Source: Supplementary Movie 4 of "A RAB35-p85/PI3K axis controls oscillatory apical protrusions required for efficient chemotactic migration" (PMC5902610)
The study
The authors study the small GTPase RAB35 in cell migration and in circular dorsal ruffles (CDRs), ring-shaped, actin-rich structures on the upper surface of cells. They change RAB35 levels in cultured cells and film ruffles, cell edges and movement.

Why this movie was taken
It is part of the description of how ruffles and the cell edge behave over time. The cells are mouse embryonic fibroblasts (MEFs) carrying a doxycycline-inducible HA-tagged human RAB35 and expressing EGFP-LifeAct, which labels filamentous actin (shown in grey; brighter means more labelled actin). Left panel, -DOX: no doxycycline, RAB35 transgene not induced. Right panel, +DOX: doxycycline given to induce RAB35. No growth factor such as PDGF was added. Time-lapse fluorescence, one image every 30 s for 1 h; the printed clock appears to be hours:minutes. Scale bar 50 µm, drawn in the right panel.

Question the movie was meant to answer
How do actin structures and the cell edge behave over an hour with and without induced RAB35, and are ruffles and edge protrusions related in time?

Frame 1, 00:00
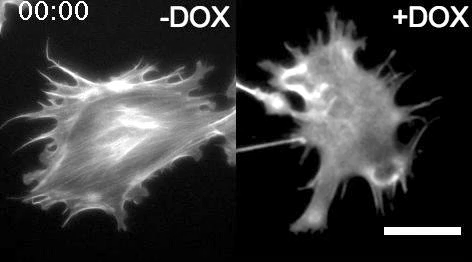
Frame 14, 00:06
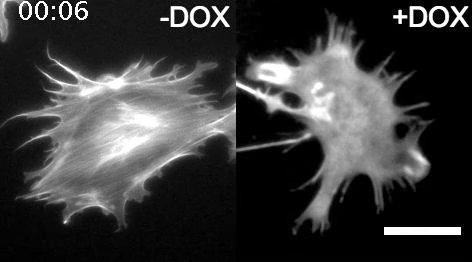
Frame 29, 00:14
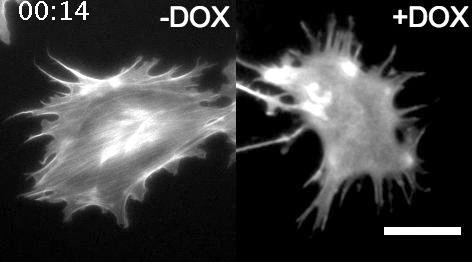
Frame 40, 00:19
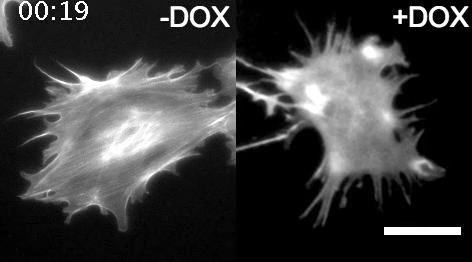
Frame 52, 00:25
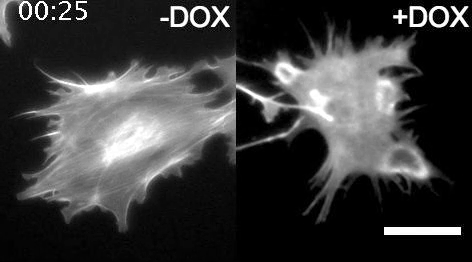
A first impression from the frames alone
Each ruffling site may share a slow recurrence of about 15-25 minutes. Timed from one ring opening to the next, the sites look more alike than the notes' 2-7 minute gaps (actin loss to next focus) suggest. Upper right: rings near 00:15, 00:39, 00:58. Lower right: about 00:01-00:03, 00:18, 00:41. Upper left: about 00:03, 00:22-00:24, 00:46. Lower left: about 00:22 and 00:40, then a ringless patch near 00:55. Lateral: 00:20 and 00:59, with weak foci near 00:32 and 00:39, as if one cycle failed. Inference: a slow recovery variable, such as membrane or receptor recycling, which RAB35 could influence, may set the interval rather than actin turnover alone. This is slower than the roughly six-minute recurrence cited earlier for disc-shaped fibroblasts. Two or three cycles per site cannot prove periodicity.

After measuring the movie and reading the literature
Ruffles return about every 20 minutes
In one cell made to overproduce RAB35, six of seven measured gaps between ring-shaped actin ruffles in the same edge region were 17.5-24.5 minutes, a rhythm the source paper itself already reports as about 20 minutes.

Three limits come first. All counts come from one cell, were read by eye, and could not be replaced by an automatic count: my ring detector fired in 57 of 121 frames of the uninduced cell. One of five regions does not fit. And nothing in this movie labels or perturbs membrane recycling, so the proposed mechanism is untested.

What is seen: the RAB35-induced cell repeatedly throws up actin rings in five edge regions. Onsets are upper left 2, 22, 45.5 min; upper right 14, 38.5, 57.5; lower right open at 0, then 17, 40.5; lower left 20.5, 38; lateral 20, 58.5. Of seven complete intervals, six lie between 17.5 and 24.5 min; the lateral one is 38.5 and fits only if weak foci are called a failed cycle. With a 1.5-min reading error, 3 to 6 of 7 fall within 15-25 min. The upper-left ring breaks and re-opens after about six minutes near the end; counting that removes the regularity. Fixed-site autocorrelations are weak.

Is it more regular than chance? Against a random-wait model matched for mean and number, intervals this even occur in 4-6% of runs without a dead time and 20-44% with 5-7 min of dead time. Having six of seven within 17-25 min is rarer (at most 1.7%), but that band was chosen after the fact. The data favour a recovery period after each ruffle; they do not show a clock.

Elsewhere: Movie 6 shows three bursts, two intervals of about 20 min, but the bursts shift position and only 16 of 48 tiles repeat. It is also the authors' chosen example. Movie 5 is too short. Movie 2 gave no period, with a measure that also fired where the paper counts almost no ruffles. No rings were seen in the -DOX cell by eye.

The source paper already reports ruffles forming repeatedly in the same location with a typical period of about 20 min, plots three peaks in Fig. 3d, and proposes RAB35 cycling with PI3K feedback as tuner. Earlier work described periodic reappearance with size-dependent recovery at 5-6 min. What remains new is a list of seven intervals.

A loose bunching of onsets near 14-22, 38-45 and 58 min is weakly supported (P 0.02-0.26) and may reflect refreshed medium. I score the finding low: correct in outline, already published.

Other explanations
1. Random re-initiation after each ring plus a short dead time, seen through a 60-min window: CV P 0.04-0.44 by dead time. Not excluded; about 22%. The post hoc band test (P 0-0.017) speaks against it.
2. Cell-wide pacing or a shared start: onsets bunch at 14-22, 38-45.5, 57.5-58.5 min; best common period 19.5 min, Rayleigh R 0.68; P 0.02 against uniform times, 0.07 against shifted site trains; largest gap P 0.26 and 0.13. Against: site areas mostly uncorrelated (r -0.43 to 0.59) and summed area has no period (0.06). Medium was refreshed before imaging. About 10%.
3. Counting artefact from by-eye sites and events: about 8%; Movie 6 argues against, but was chosen by the authors.
4. Focus, bleaching or splicing: no sign.

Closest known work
PMC5902610 (opened; source and nearest): same cell line and induction, same-location recurrence of about 20 min, plotted for one region (Fig. 3d). What is left as new is only a per-region list of seven intervals in the Movie 4 cell, with one misfit.
PMC4289068 (opened, passages): ruffles re-appear periodically at one position in spontaneously ruffling 3T3 cells; typical 5-6 min, recovery as short as 1 min and longer for larger ruffles; limited resource proposed. Same behaviour, 3-4 times faster, no RAB35.
PMC5481797 (opened, passages): bistable front model; no 20-min recurrence in the passages read.

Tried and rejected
Fixed-box area traces: dominated by drifting caps and protrusions. Whole-cell summed area: best lag 27 min, 0.06. A timer started at ring onset (long ring, short rest): Spearman -0.38, p 0.40; permutation P 0.23, 0.056 only without LAT; not claimed. Movie 2 grid measure, -DOX transient-area measure and enclosed-core ring detector (76 of 121 frames +DOX, 57 of 121 -DOX): not specific, not used. First null not matched for mean interval; replaced.

